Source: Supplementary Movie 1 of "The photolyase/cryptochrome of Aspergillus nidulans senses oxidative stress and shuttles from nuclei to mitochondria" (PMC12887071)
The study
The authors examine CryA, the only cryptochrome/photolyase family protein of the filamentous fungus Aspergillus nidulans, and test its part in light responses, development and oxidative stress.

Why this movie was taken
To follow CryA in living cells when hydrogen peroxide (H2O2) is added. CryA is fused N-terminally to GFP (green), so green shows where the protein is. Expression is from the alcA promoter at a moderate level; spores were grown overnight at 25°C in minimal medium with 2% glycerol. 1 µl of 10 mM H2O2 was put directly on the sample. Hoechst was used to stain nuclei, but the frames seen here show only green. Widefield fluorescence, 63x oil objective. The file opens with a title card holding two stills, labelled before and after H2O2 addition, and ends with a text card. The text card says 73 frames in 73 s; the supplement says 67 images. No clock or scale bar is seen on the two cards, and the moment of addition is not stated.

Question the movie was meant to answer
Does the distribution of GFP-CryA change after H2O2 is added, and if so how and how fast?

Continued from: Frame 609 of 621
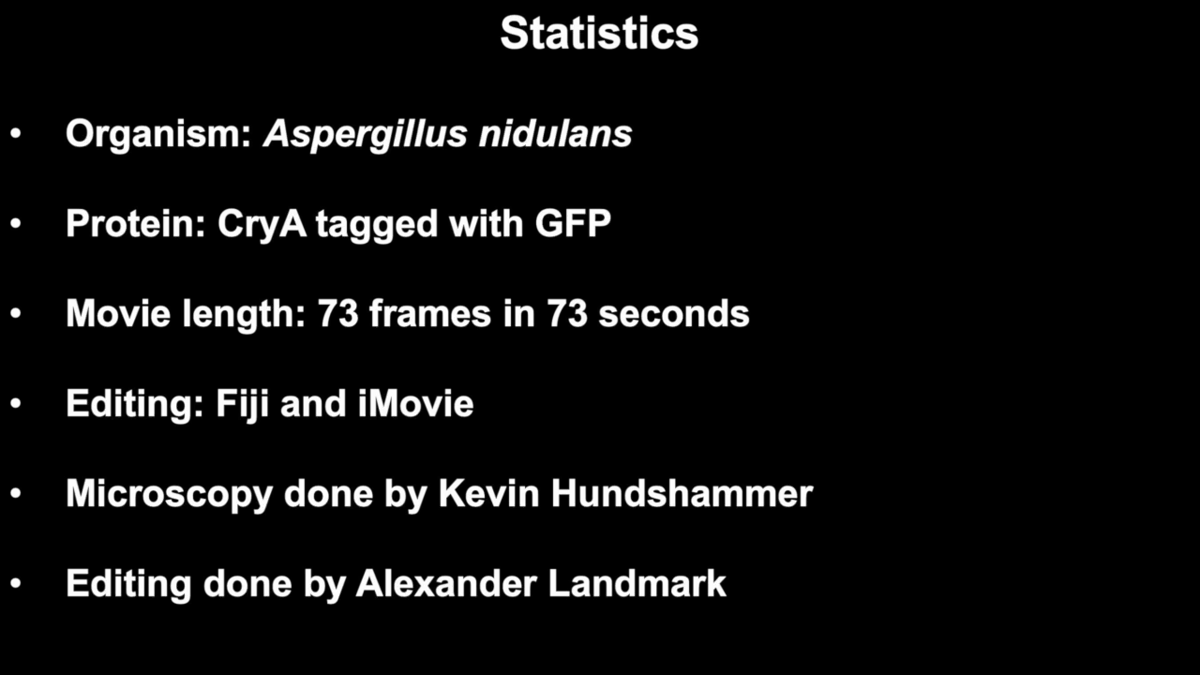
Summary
An *Aspergillus nidulans* germling carries several nuclei in one cytoplasm, so a protein leaving its nuclei enters space they share. From 0 to 14 s most detectable GFP-CryA sits in three nuclei and the spore, with faint polar tails showing a small extranuclear pool. At 14–16 s a jolt, perhaps the H2O2 drop landing, swings the spore end and leaves the germling straighter. This new layout matches both title stills, and the "before" still fits the layout at about 20–22 s best, so it probably comes from after the jolt and even after the caption.

The addition caption appears at 17 s. Dim threads are visible at 16, 18 and 19 s, but are hidden at 17 and 20–21 s by darker display settings, so they are probably the existing pool. From 24–25 s the threads gain on both nuclei and spore, and form a nearly continuous strand by 26–29 s. The nuclei lose contrast from 35 s, and by 48 s the farthest barely exceeds the threads. The threads persist, fading, to 72 s. Such speed requires existing protein to move, probably by net nuclear export; some CryA probably remains in the nuclei.

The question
Partly answered: GFP-CryA distribution changes, from mainly nuclear to largely extranuclear threads. The fairest comparison is frame 289 (19 s) with frame 319 (27 s): the nuclei have similar displayed width, but the threads are several times brighter at 27 s. Frame 291 (20 s) is a poor baseline, because its dark gaps come partly from the display setting. The interval ending at frame 311 holds the onset, at 24–25 s, about 7–8 s after the caption or 9–11 s after the jolt. The interval ending at frame 403 shows nuclear contrast falling by about 31 s after the caption.

The exact delay and amount moved stay uncertain because of saturation, display scaling that changes from image to image, focus and an unseen addition. One germling without a mock-addition control cannot prove that H2O2 is the cause.

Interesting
1. CryA ends in narrow threads with recurring gaps, suggesting a tubular organelle. The authors' legend describes a shuttle to mitochondria, and in other work unstressed *A. nidulans* mitochondria are long tubules (PMC12377116), but no mitochondrial marker is shown here. I am fairly confident that this is not only free cytoplasmic protein, but the movie alone does not identify the organelle. Mitochondrial and ER markers imaged with GFP-CryA, followed by fractionation, would test this.

2. Polar tails and neck strands before the jolt, and similar dim threads at 16–19 s, suggest that some CryA is already extranuclear without added stress, so H2O2 might enlarge an existing pool. Confidence is moderate, since overexpression, excitation light or handling could contribute. Native-level tagging and confocal stacks at low light, before any addition, would test this.

3. The nuclei respond unevenly: the nearest to the spore keeps a bright core longest and is still about twice as bright as its threads at 72 s, and the spore stays saturated. Local H2O2 breakdown, unequal exposure or nuclear state could explain this, but so could thickness, focus or an overlapping thread. Confidence is low. Uniform H2O2 perfusion with a peroxide sensor, a nuclear marker and unsaturated confocal imaging would separate these.

